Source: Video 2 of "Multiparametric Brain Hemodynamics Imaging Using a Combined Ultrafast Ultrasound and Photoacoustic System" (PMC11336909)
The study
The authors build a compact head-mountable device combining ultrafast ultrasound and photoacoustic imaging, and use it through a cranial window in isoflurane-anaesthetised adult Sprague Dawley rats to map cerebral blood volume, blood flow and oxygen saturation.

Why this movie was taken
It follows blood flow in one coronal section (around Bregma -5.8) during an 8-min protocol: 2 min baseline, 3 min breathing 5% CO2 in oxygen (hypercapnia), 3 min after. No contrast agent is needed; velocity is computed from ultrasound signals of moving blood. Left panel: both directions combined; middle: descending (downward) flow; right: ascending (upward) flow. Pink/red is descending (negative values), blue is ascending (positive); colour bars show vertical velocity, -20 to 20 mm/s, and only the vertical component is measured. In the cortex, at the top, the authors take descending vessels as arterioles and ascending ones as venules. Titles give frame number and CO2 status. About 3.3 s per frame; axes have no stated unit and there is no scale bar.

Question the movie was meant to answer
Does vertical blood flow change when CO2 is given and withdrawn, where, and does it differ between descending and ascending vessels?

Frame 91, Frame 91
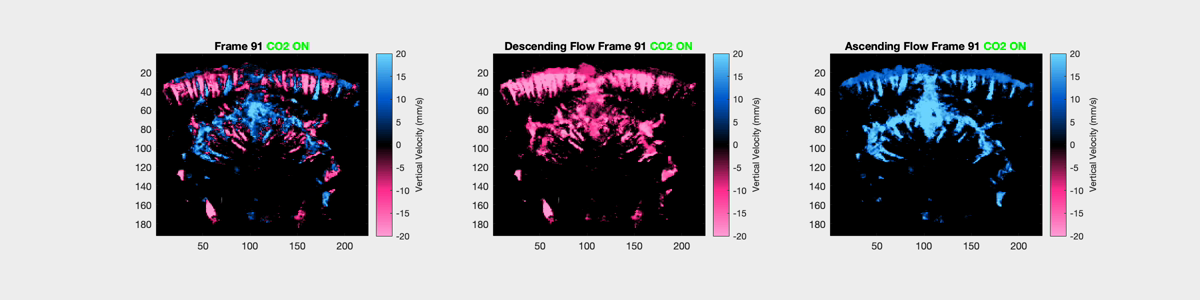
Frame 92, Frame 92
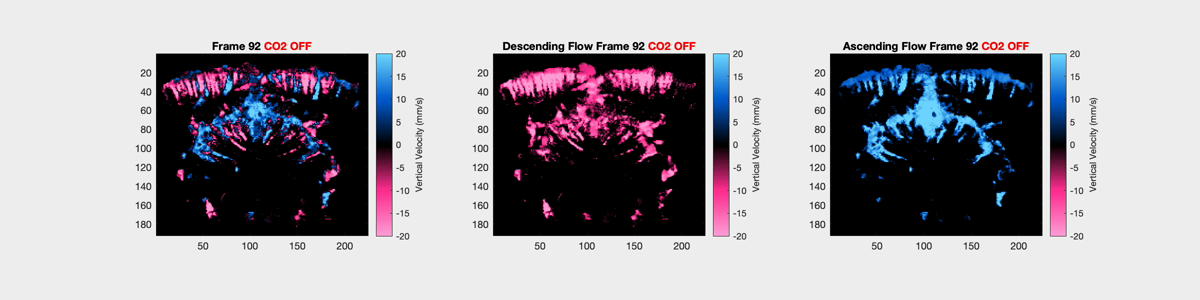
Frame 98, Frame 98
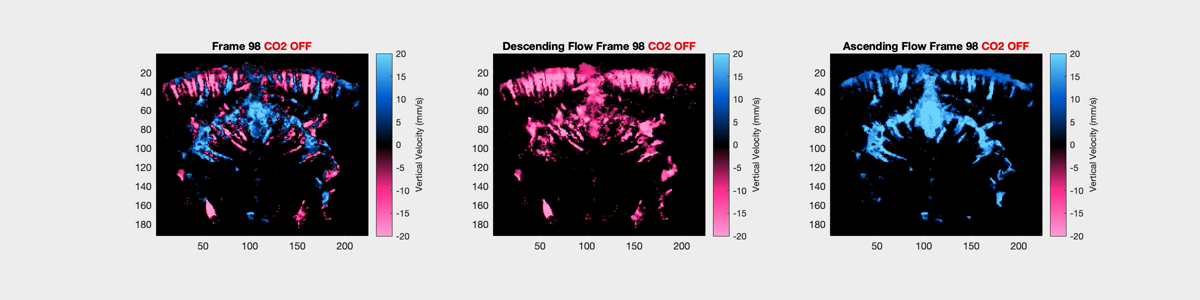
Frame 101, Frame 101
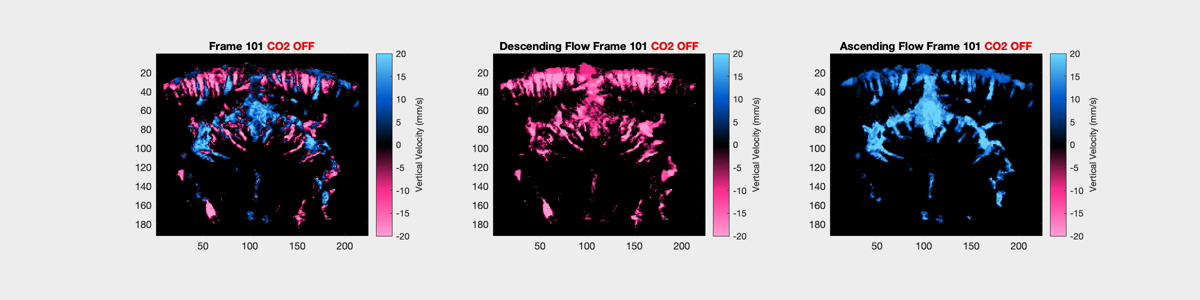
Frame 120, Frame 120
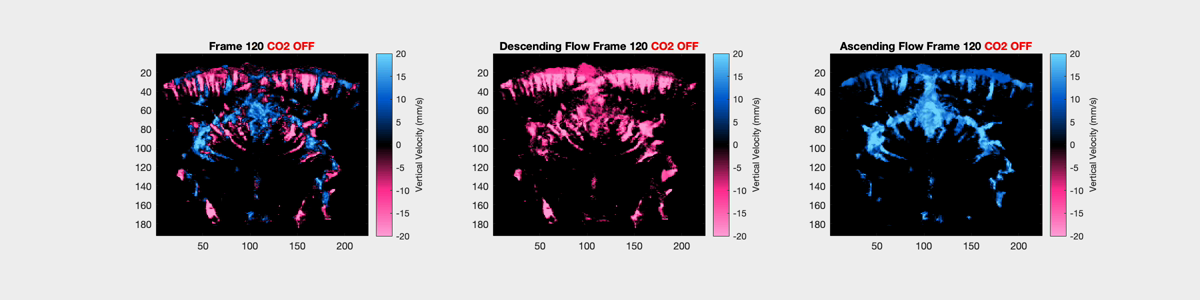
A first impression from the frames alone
A deep midline vessel signal vanishes during CO2, then overshoots for about a minute after withdrawal. Seen in frames: faint midline fragments at rest are nearly absent in CO2. From about frame 98 a thin vertical streak grows, is clear by frames 101 to 117, shrinks by about frame 126 and ends near its resting strength. It appears in both the descending and ascending maps at one place. Known: paramedian perforating arteries enter the brainstem at the midline from the basilar artery. Inference: a perforator rebound as cortical demand falls, an effect of post-CO2 breathing or pressure undershoot, or a low-motion window that lets weak deep flow be detected. Two directions at one place suggest an adjacent artery and vein, or ambiguous spectra near the speed limit. The background does not describe an overshoot.

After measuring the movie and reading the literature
Deep midline vessel flares after CO2 ends
In one rat and one CO2 cycle, a deep midline brain vessel drops out of the flow map during CO2 and is mapped strongly for about a minute afterwards; the vessel itself never disappears, and whether its flow really rebounds or it only crosses a quality cut-off in the calculation is untested.

What could not be tested comes first: there is one rat, one CO2 cycle, no ungated spectra, and no breathing or pressure record. The main test of my first reading, a plain threshold artefact, came out partly against it.

Seen. Below the rat midbrain core a midline streak is mapped faintly at rest, not at all in CO2, strongly for about a minute after withdrawal, and faintly again at the end (6%, 0, about 70% and 15% of its box). Descending and ascending maps agree (r = 0.97). Speckle and in-plane motion do not explain it. The vessel itself never vanishes: the blood-volume movie from the same run shows it in every epoch, about 5 points down in CO2 and 3-4 points up afterwards relative to its surroundings.

The two halves of the finding differ. Loss during CO2 is general: detection falls in 7 of 7 detectable deep vessel segments and relative blood-volume signal in 8 of 8. The source paper already reports negative values for the sagittal sinus, and power Doppler is known to fall with speed, so this half is ordinary. The overshoot is particular: 1 of 7 segments, 66 of 82 marginal midline pixels against 8 of 401 elsewhere.

Untested cause. The Methods blank pixels that fail autocorrelation and directional-power gates, so a vessel at the margin turns a small change into an all-or-none display. Both directions switching together fits this, as does the patchy midline vessel in Figure 2c at rest. But two lateral vessels with larger relative blood-volume gains do not overshoot in detection, the midline's own signal stays raised while the streak decays, and its ascending speed in fully detected pixels is higher during the streak (13.8 against 7.8 mm/s, the latter from 27 pixels). Something particular to this vessel changed: its flow, its spectrum, or its position relative to the slice. I put gate amplification of a modest change at about 50% and a real transient rise in flow at about a third. Super-resolution shows mainly upward flow there, consistent with a perforating artery; artery or vein is not established.

The paper shows the vessel in Figure 4b, 4c and 4e but plots only cortex, sagittal sinus and ventricle; the images S9-S11 could not be opened. The nearest opened paper describes a carotid signal drop at CO2 onset in mice. What is left as new is the post-CO2 overshoot in one vessel. Re-running the raw data without the gates, in all four rats, would settle it.

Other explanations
1. Real transient rise of axial flow in this vessel (about 33%). For: unique to 1 of 7 deep vessels; higher speed in interior pixels; ascending dominates the combined panel (0.45 against 0.18), matching mainly ascending ULM. Against: both directions rise together; CBV does not decay with the streak; baseline speeds come from only 27 interior pixels.
2. Out-of-plane shift or other motion (about 10%). In-plane motion is excluded; constant width and centroid speak against, not exclude.
3. Steal or CO2 constriction particular to ventral midbrain (about 5%). For: relative CBV falls in CO2. Against: it falls in 8 of 8 deep segments and in the sagittal sinus ROI, so it is not particular to this site; adjacent tissue does not fall; CO2 constriction is described as unique to the retrotrapezoid nucleus.
4. Random noise (<2%): excluded by 120 control boxes and a co-located CBV and ULM vessel.
Two directions at one place: adjacent artery and vein, out-of-plane flow with a spectrum spanning zero, or common gating; not separable here. Aliasing is unlikely for the displayed 20 mm/s (limit about 48 mm/s, inference), but the scale clips at 20.

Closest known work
Nearest opened: PMC11369082 (passages): brief 20% CO2 in mice drops internal carotid fUS signal about 10% before the cortical rise. Same: a large deep vessel loses signal in CO2. Differs: onset effect, different vessel; no post-CO2 overshoot in the passages read.
PMC7509671 (passages): the vUS method and its gates; noise lowers first-lag g1, opposite flows share voxels, power Doppler falls with speed. Differs: no CO2.
PMC7521922 (passages): CO2 constricts retrotrapezoid arterioles and dilates raphe obscurus, NTS and cortex; mouse slices, medulla.
PMC5988288 (passages): regional rat CBV under CO2 by MRI, no vessel time course.
PMC5422071, PMC3728315: seen in searches, not opened.
Left as new: only the minute-long post-CO2 overshoot in one midline vessel's flow map (n = 1). Loss of large-vessel signal in CO2 is not new: the source reports it for the sagittal sinus.

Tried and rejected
Random speckle (120 boxes) and in-plane motion: rejected. Blended frames: present, harmless. Deep-wide overshoot: rejected, 1 of 7 segments. Power contrast as sole driver: rejected for the decay. Gate crossing predicted from CBV gain alone: failed across vessels, so my first reading of a plain artefact was withdrawn. CO2 loss as a midline speciality: rejected, 7 of 7. The S1 grey scale rises across the frame in CO2 more than rCBV, so it was not used as absolute. The S1-S2 registration is approximate (r = 0.50). Segment and pixel counts are from one section, and neighbouring pixels are not independent. Three searches for post-CO2 undershoot or recovery found no direct precedent.

